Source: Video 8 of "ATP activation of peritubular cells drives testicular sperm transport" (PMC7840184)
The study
The authors ask how peritubular cells, the smooth muscle-like cells that form a single flat layer around mouse seminiferous tubules, respond to extracellular ATP, using cultured cells, isolated tubules and the exposed testis of living, anaesthetised mice.

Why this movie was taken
It is a local stimulation experiment in the living animal. Adult SMMHC-CreERT2 x Ai95D male, treated with tamoxifen so that smooth muscle cells and peritubular cells express the calcium sensor GCaMP6f. A glass micropipette pushed through the testis capsule (tunica albuginea) into the space between tubules puffs nanolitre volumes of saline with 1 mM ATP and 4 µM Alexa Fluor 555. Single-panel multiphoton overlay: green is GCaMP6f (ΔF/F; black low, bright green high calcium), red is Alexa Fluor 555, marking the puffed solution. Yellow is signal in both channels. Acquired at about 2 frames per second; replay is labelled 2.5x. No clock is printed, and the puff time is not stated. An opening title fades out over the first frames. Scale bar 50 µm.

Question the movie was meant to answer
What, if anything, happens to peritubular cell calcium and to the tubules when ATP is puffed next to them in the living testis, where and when?

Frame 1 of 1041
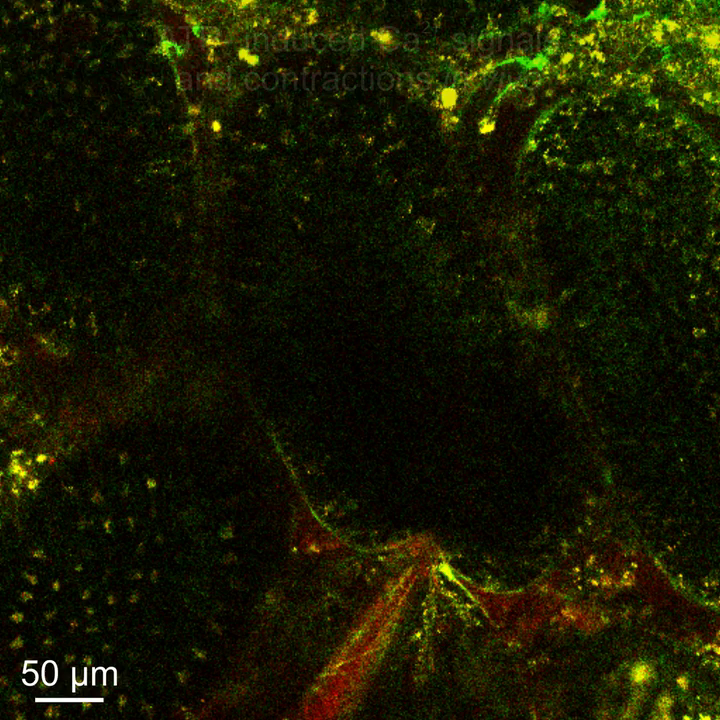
The peritubular cells are at rest, with low calcium. They form a single flat, smooth muscle-like sheet around each seminiferous tubule, outside the Sertoli and germ cells. Their contraction is thought to help move immobile sperm and fluid toward the rete testis. Between tubules lies the interstitium, with vessels, Leydig cells and macrophages. ATP puffed there would reach the peritubular layer from its outer face. In other smooth muscle, purinergic receptors (P2X channels, P2Y receptors) raise cytosolic calcium, which activates myosin through calmodulin and myosin light-chain kinase; the experiment asks whether this layer responds similarly in the living testis, and whether the tubule wall then moves.

A large tubule occupies the centre, with neighbours pressed around it. GCaMP6f gives only a thin, faint, broken rim along its wall, as expected for a one-cell-thick layer cut edge-on. Stronger patches in the tissue at the far end are probably vascular smooth muscle or other peritubular cells with higher calcium or expression. The dye-filled pipette ends against the central tubule's wall, and dye already occupies adjacent interstitial wedges, so some solution has probably leaked or been ejected earlier; this baseline may not be completely ATP-free. Specks bright in both channels, including those inside tubules, are probably autofluorescence rather than calcium signals.

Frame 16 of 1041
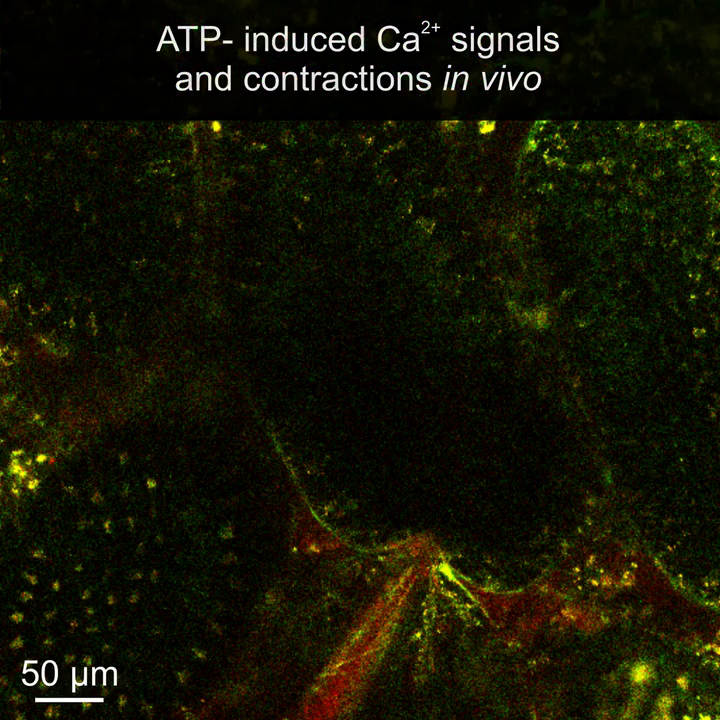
The peritubular cells show no new calcium signal and the tubule walls have not moved. GCaMP6f still traces the same thin, broken rim around the central tubule, including the wall touching the pipette, and the Alexa Fluor 555 remains in the same interstitial wedges without spreading, so no new puff is visible.

This is weak evidence for a quiet baseline, however: even the fine background grain looks unchanged, so the opening image is probably being held while the title comes up, and little or no tissue time may have passed. The loss of signal from the tissue at the far end is the title covering it, not a fall in calcium. The dye around the pipette still suggests earlier leak or ejection, but these frames cannot show whether the cells have adapted to any ATP in it, or whether that ATP has been broken down by ectonucleotidases.

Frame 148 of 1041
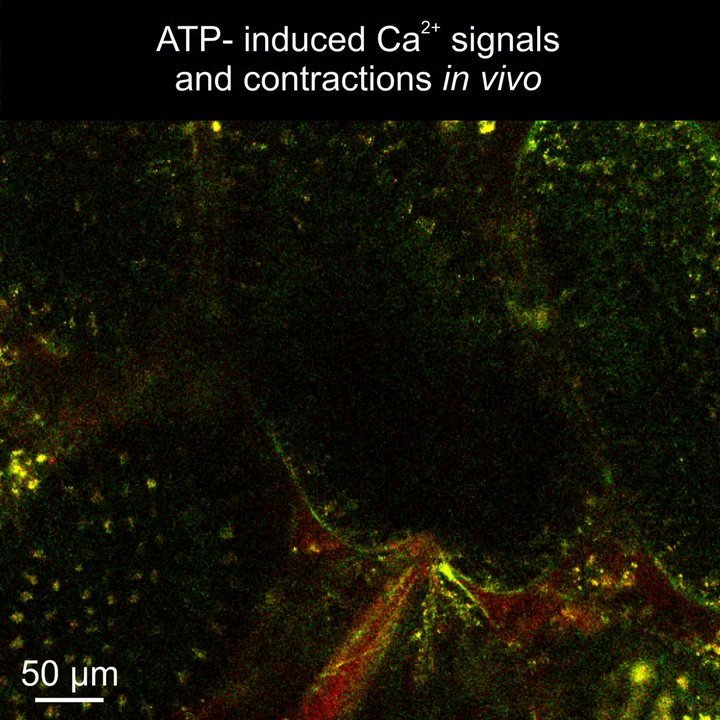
The peritubular cells show no calcium response and the tubule walls no contraction, but this is probably not a recording of resting behaviour. The GCaMP6f rim around the central tubule, the Alexa Fluor 555 in the interstitial wedges and even the pixel-level grain, which should differ between independent scans, match the previous frame. This strengthens the earlier suspicion that one image is being held under the title, so little or no tissue time has passed.

The stillness therefore says nothing about whether the peritubular layer has spontaneous calcium activity, or whether ATP that may have leaked with the dye has already adapted its receptors. The image is useful only as a reference for the state before any visible new puff: low calcium in the wall beside the pipette, and dye confined to the interstitium outside the tubules.

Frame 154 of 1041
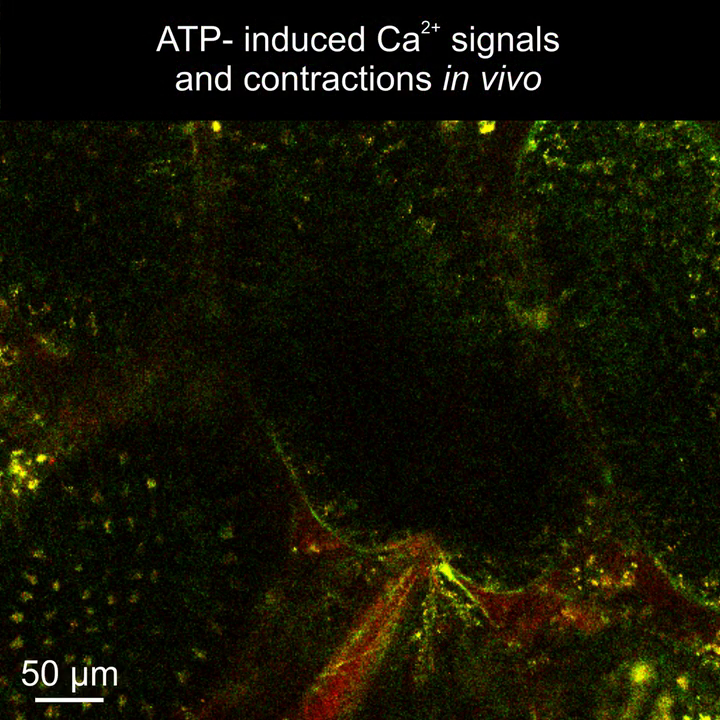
The peritubular cells still show no calcium rise, and the tubule walls have not moved. GCaMP6f traces the same faint, broken rim beside the pipette, and the Alexa Fluor 555 stays in the same interstitial wedges, so there is no sign that a new dose of ATP has reached the layer. The detail within the neighbouring tubules and the strip of interstitium between them is also unchanged beyond faint differences in grain no larger than compression would give, so this is probably still the held opening image.

The interval therefore adds nothing about resting calcium activity, receptor adaptation or ATP breakdown in this tissue. The pre-puff reference stands: low calcium in the wall facing the pipette and a relaxed or at least unmoving tubule outline, against which any later calcium rise or inward movement of the wall can be judged.

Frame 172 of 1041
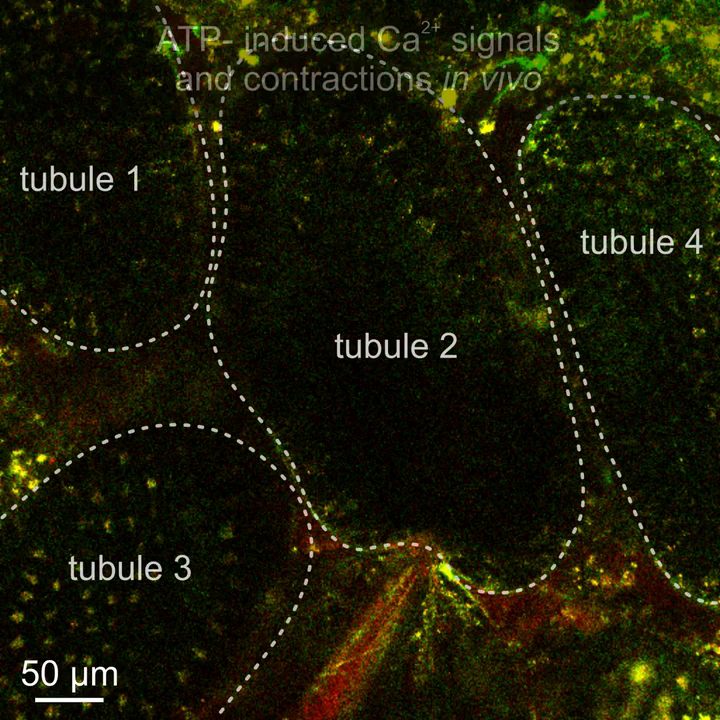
The peritubular cells are still quiet and the walls still. The GCaMP6f rim and dye-filled wedges are unchanged, so this is probably still the held opening image. The strong GCaMP6f patches beyond the far ends of tubules 2 and 4 reappear only because the title is fading; they were there at the start and are not a calcium rise.

The authors' outlines now separate four tubules, each with its own peritubular sheet and with interstitium between them. The pipette ends against tubule 2, whose wall is slightly dented at the tip, probably by the glass pressing on it, so this dent should not later be read as a contraction. Dye already lies in the wedges toward tubules 3 and 4, so ATP could reach their layers as well, while tubule 1 lies farther away. Comparing them should show whether a response follows the spread of ATP, and the outlines give a fixed reference for wall movement.

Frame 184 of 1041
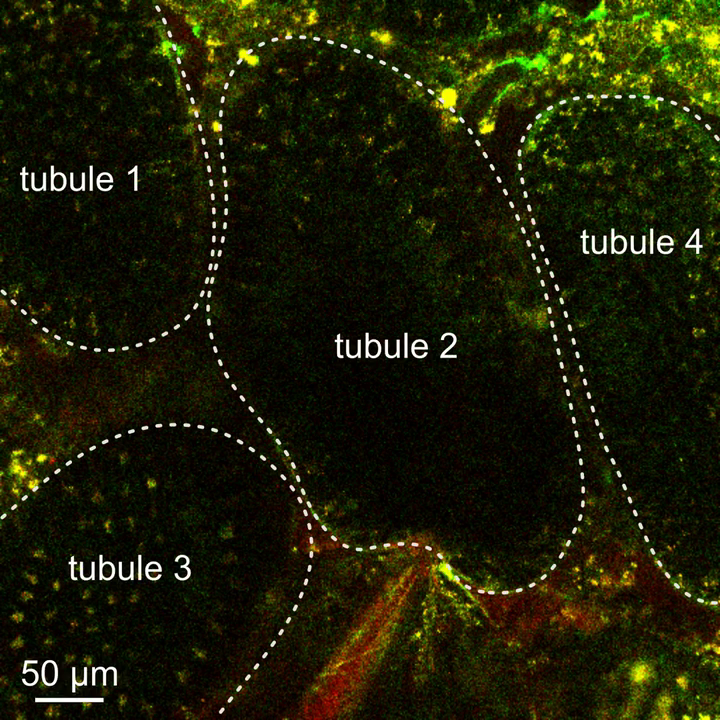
The peritubular cells remain at low calcium and no tubule has moved against its outline. The tissue detail and the dye in the wedges are unchanged, and only the title has finished clearing, so this is probably still the held opening image with no new ATP delivered.

With the far ends of the tubules uncovered, the starting GCaMP6f pattern can be read in full. A curved, paired strand in the interstitium between the ends of tubules 2 and 4 looks like the wall of a small vessel, which would fit smooth muscle also expressing the sensor. A patch on tubule 1's wall and a band just inside tubule 4's end are more likely peritubular cells, perhaps cut obliquely so that more of the sheet lies in the optical plane. Since these signals are present before any visible puff, only a rise above them should count as a response to ATP.

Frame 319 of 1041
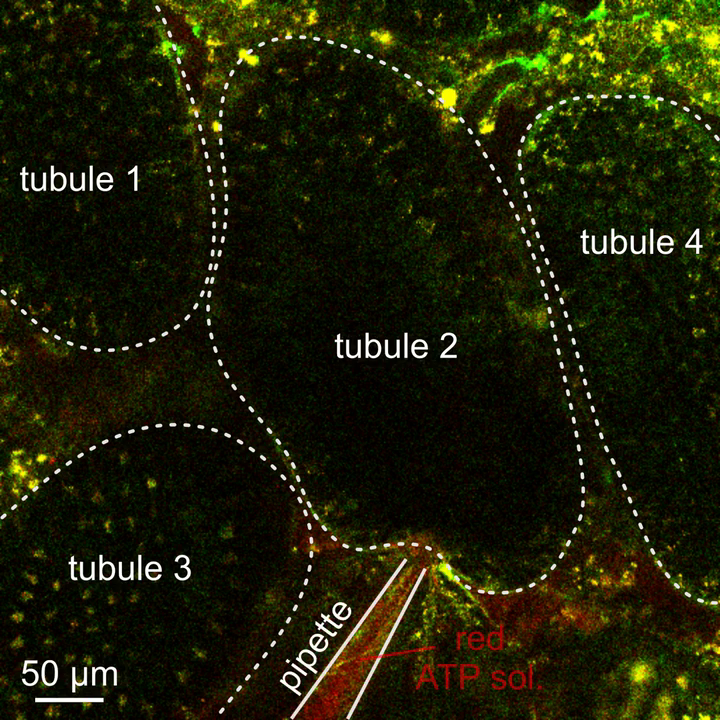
The peritubular cells show no new calcium rise, tubule 2 has not moved against its outline, and no new ATP has been released. The tissue and its fine grain are still unchanged while the pipette labels appear, so the opening image is probably still being held.

The labels identify the dye-filled shaft as the ATP source, facing the outer side of tubule 2's peritubular layer, so its cells at the dent should meet the highest ATP concentration first.

A compact patch sits on the wall right next to the tip, with fine strands running from it into the interstitium. It has been there from the start, so it is not a response to a puff seen here. It is nearly as bright in the Alexa Fluor 555 channel as in the GCaMP6f channel, so much of it is probably autofluorescent or dye-stained tissue pulled by the pipette rather than a cell with high calcium, although a peritubular or vascular muscle cell stressed by the glass could contribute.

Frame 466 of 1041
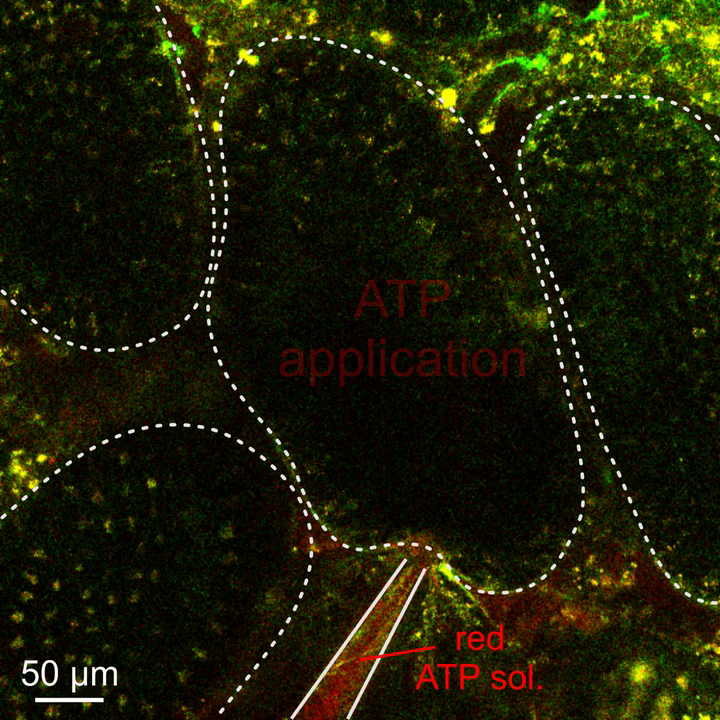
The peritubular cells remain at low calcium and all four tubules still match their outlines, so the tissue has not yet responded to anything. A caption announcing the ATP application is fading in, but Alexa Fluor 555 has not spread beyond the pipette and the wedges it already filled, and GCaMP6f along tubule 2's wall, including the stretch facing tubule 3, is unchanged. The grain is also unchanged, so this is probably still the held opening image, with the caption marking a puff about to come.

The useful comparison will be timing. Dye leaving the tip should show when and roughly how far the solution travels, although ATP is smaller than the dye and can be broken down by ectonucleotidases. If ATP acts directly on the peritubular cells, their calcium should rise first in the wall at the tip, and any contraction should follow that rise. Wall movement arriving together with the dye, before calcium, would instead suggest a mechanical push from the injected fluid.

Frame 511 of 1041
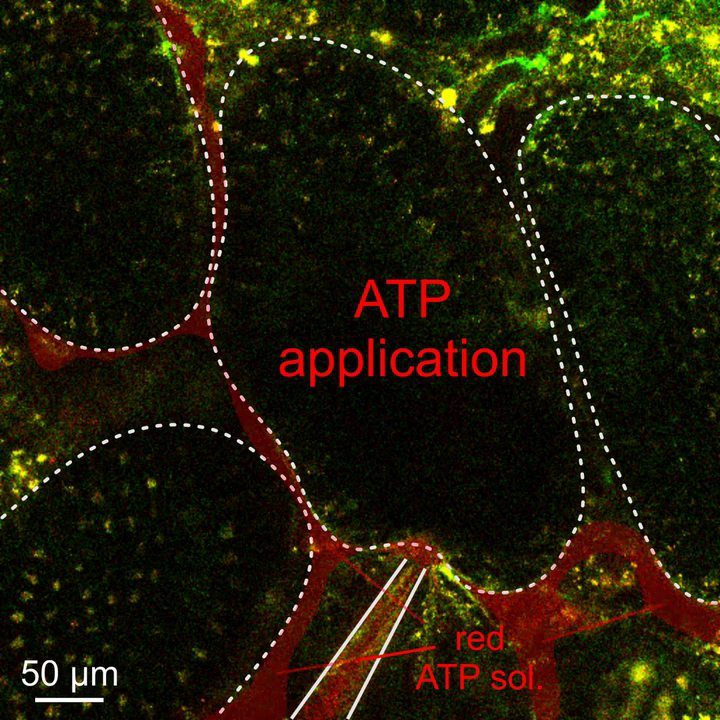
The peritubular cells still show no calcium rise and the tubule walls have not moved. The sudden red in the interstitium is probably shading drawn by the authors over the held opening image, not a puff: it is flat and sharp-edged, appears all at once far from the tip and is joined to the label by pointer lines, while the GCaMP6f pattern and grain beneath are unchanged.

The shading is still useful as the authors' map of where the ATP solution lies or will go. It follows the fluid-filled clefts between tubules and stays outside them: past the tip, along tubule 3, up between tubules 2 and 1, and into the wedge toward tubule 4. The interstitium probably acts as a connected channel, bathing the outer face of several peritubular layers.

Tubule 1, earlier treated as a distant comparison, may therefore also be exposed. The unshaded narrow cleft between tubules 2 and 4 now seems the better low-exposure comparison, if the map is right.

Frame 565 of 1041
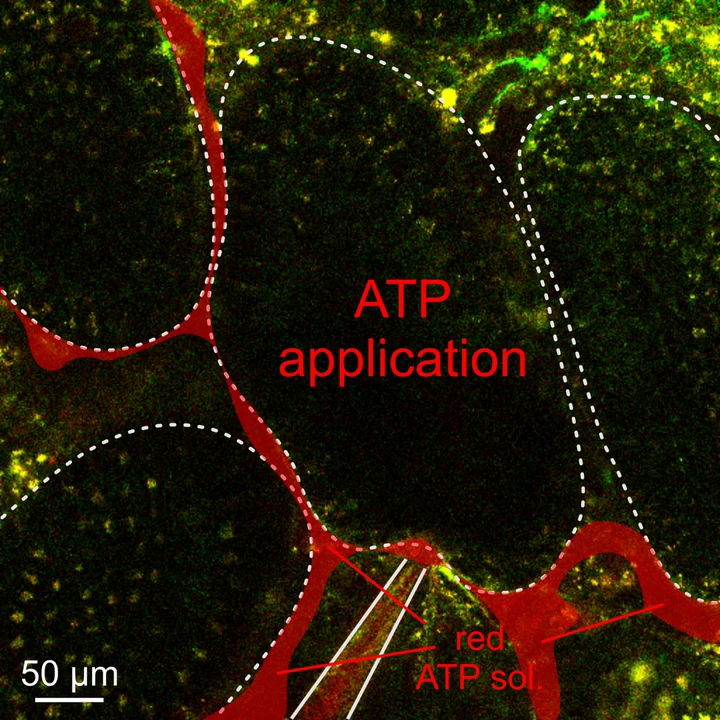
The peritubular cells remain at low calcium and no tubule has moved from its outline, so there is still no response to ATP. The mapped solution has become denser everywhere at once, with no front advancing from the tip and unchanged GCaMP6f and grain around it. This supports the earlier reading of a drawn overlay fading in on the held image, not ATP diffusing.

Fully visible, the map suggests how ATP might reach the cells. The marked solution hugs the tubule walls and skirts islands of interstitial tissue, such as the speckled one between the near ends of tubules 2 and 4. In rodent testes, wide lymphatic sinusoids run next to the tubules, while Leydig cells, macrophages and vessels cluster between them. The solution probably follows such low-resistance spaces, which would bring ATP to the peritubular layers of several tubules. Tubule 4's near end would be exposed, but its flank along the cleft with tubule 2 less so.

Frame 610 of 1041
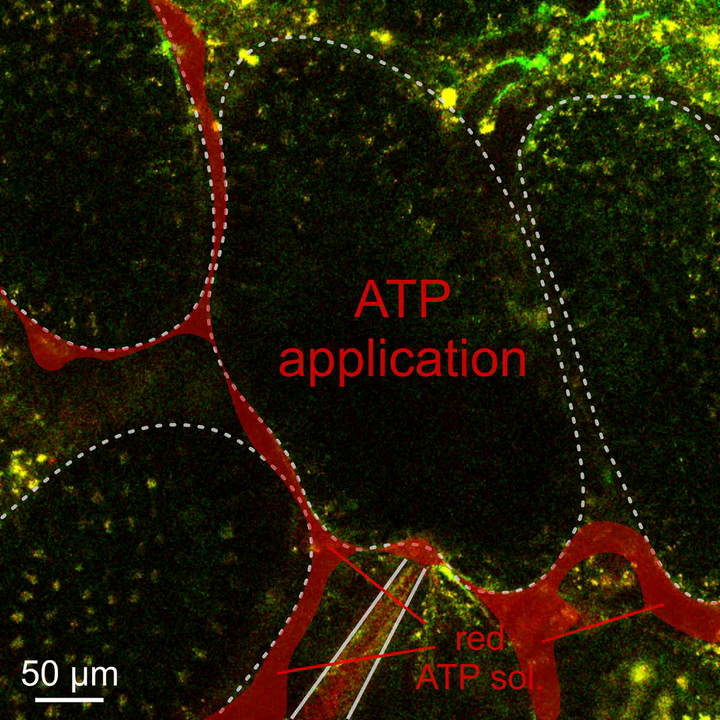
The peritubular cells are still at low calcium and all four tubules keep their outlines, so no response to ATP has begun. The marked solution, the caption and the tubule outlines are dimming together while the GCaMP6f rim, the strong patch beside the tip and the grain stay the same. This supports the reading of drawn annotations fading from a held image. The fainter red in the clefts is therefore not ATP solution draining away or being cleared by the lymph.

The fading shading shows a little more of the real signal beneath it: mottled in the wedge between tubules 2 and 4, and a soft haze of dye just across the outline at the dent. That haze is probably out-of-focus dye outside a sloping wall, rather than solution entering the tubule, but a breach by the glass cannot be excluded. Once the map is gone, any spread of Alexa Fluor 555 can be judged directly against calcium in the adjacent walls.

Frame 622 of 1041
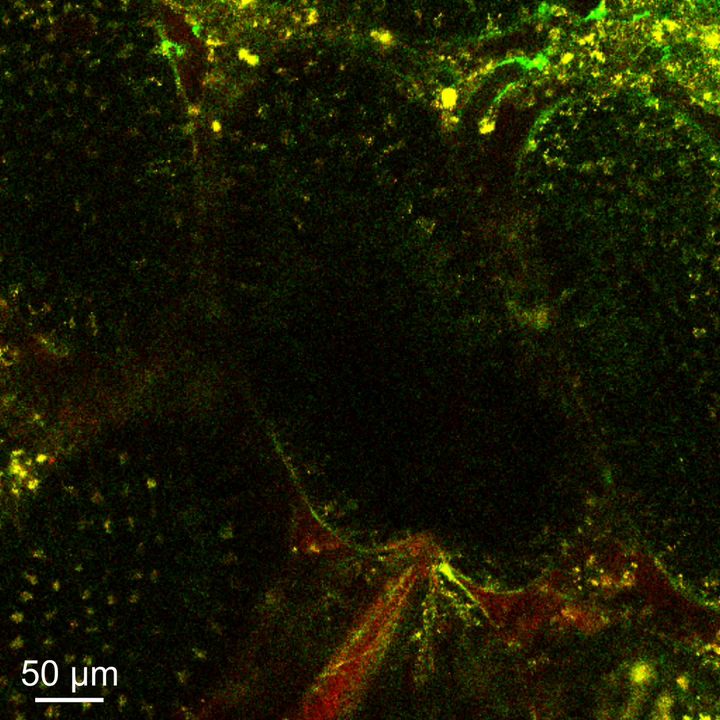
The peritubular cells are still at their starting calcium, and the tubules have not contracted. As the annotations clear, GCaMP6f reappears as a thin line on tubule 2's wall facing tubule 3 and as the patch on tubule 1's wall. Both were there before the shading covered them, so neither is a response to ATP. The wall at the tip keeps its dent.

The uncovered Alexa Fluor 555 shows where solution can be detected: the shaft, the tip, the wedge toward tubule 3 and the pocket toward tubule 4, with only faint signal near tubule 1's far end. The narrow clefts and tubule 3's flank show little, so the drawn map probably marks where solution will spread, or is too weak to see, rather than a dose already delivered.

The cleared tissue matches the opening image, so it is probably still held: nothing suggests that a puff has begun. Any calcium rise triggered by ATP, and the slower myosin-driven shortening, would still lie ahead.

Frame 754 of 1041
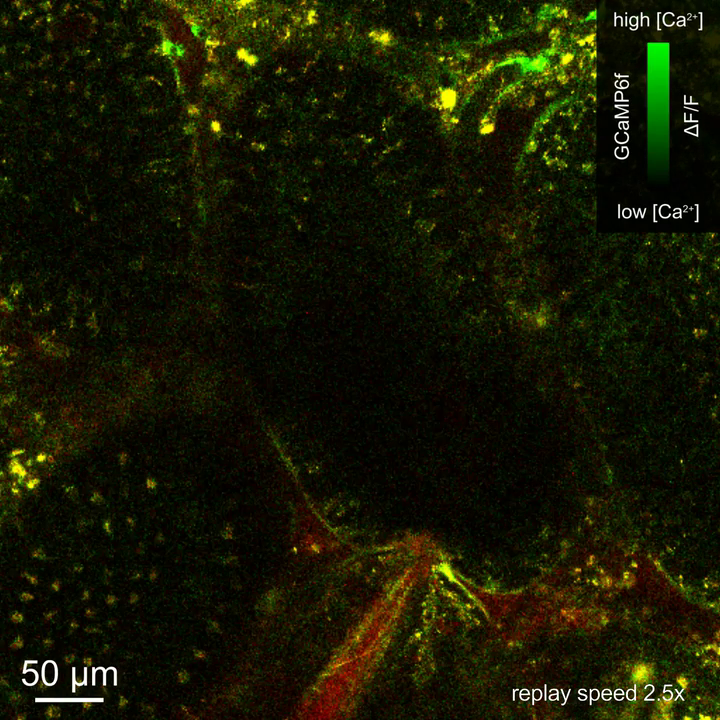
The peritubular cells are mostly at rest, but short stretches of tubule 2's wall fire on their own. This is now probably a real baseline: the replay-speed label has appeared and the grain differs from scan to scan, so living tissue is being followed at last. Over about 7 s of it, GCaMP6f flashes on the wall facing tubule 3, then about 1.5 s later at two spots on that same wall and on the flank beside the tip, toward tubule 4. Each flash is gone within a scan or two, roughly half a second to a second, as expected of the fast, brief transients of peritubular cells in other intravital work (PMC13399359).

Between these flashes calcium stays low, the patches on the walls of tubules 1 and 4 and beside the tip persist without a sustained rise, and no wall draws inward, so such signals are probably too local or brief to shorten a tubule.

Alexa Fluor 555 remains in the shaft and the wedges beside it with no advancing front. The pipette's contact and any leaked ATP are therefore not driving a visible calcium wave or contraction here, but either could have provoked these nearby flashes, and low-level leak could still have partly desensitised the receptors.

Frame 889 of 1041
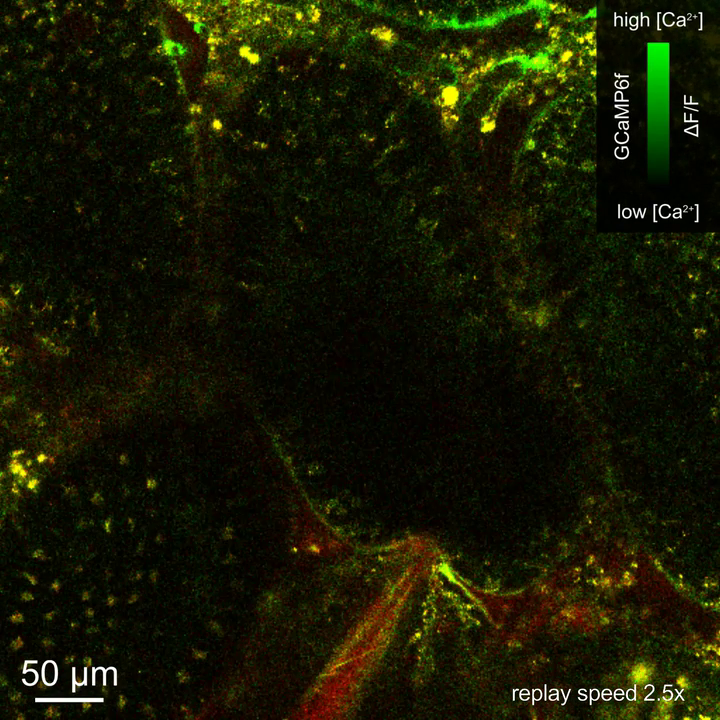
A wall beyond tubule 2's far end fires and then contracts on its own, before any visible puff and nearly 400 µm from the pipette tip. GCaMP6f lights a long, curved band there within about one scan and stays high. Over the next 3 s the band pulls roughly 15 to 18 µm away from tubule 2, opening a dark gap, while neighbouring structures shift by only about 1 µm. It is probably the peritubular layer of another tubule drawing in toward its own lumen, though a vessel is possible. Movement following calcium is the order expected if calcium activates myosin. The near-simultaneous lighting of the band suggests that its cells are coordinated, perhaps through gap junctions.

Other signals are shorter. Tubule 4's wall beside the dye-filled pocket lights twice, about 6 s apart, and tubule 2's wall flashes beside the tip and facing tubule 3. Each largely fades within a scan or two and no shortening follows, so a longer or more widespread rise seems to be needed.

Alexa Fluor 555 has not advanced, so a new ATP dose is an unlikely trigger. Leaked ATP could have provoked the flashes near the pipette, but less plausibly the distant contraction. The baseline already includes a contraction, so an ATP response must be timed to the dye.

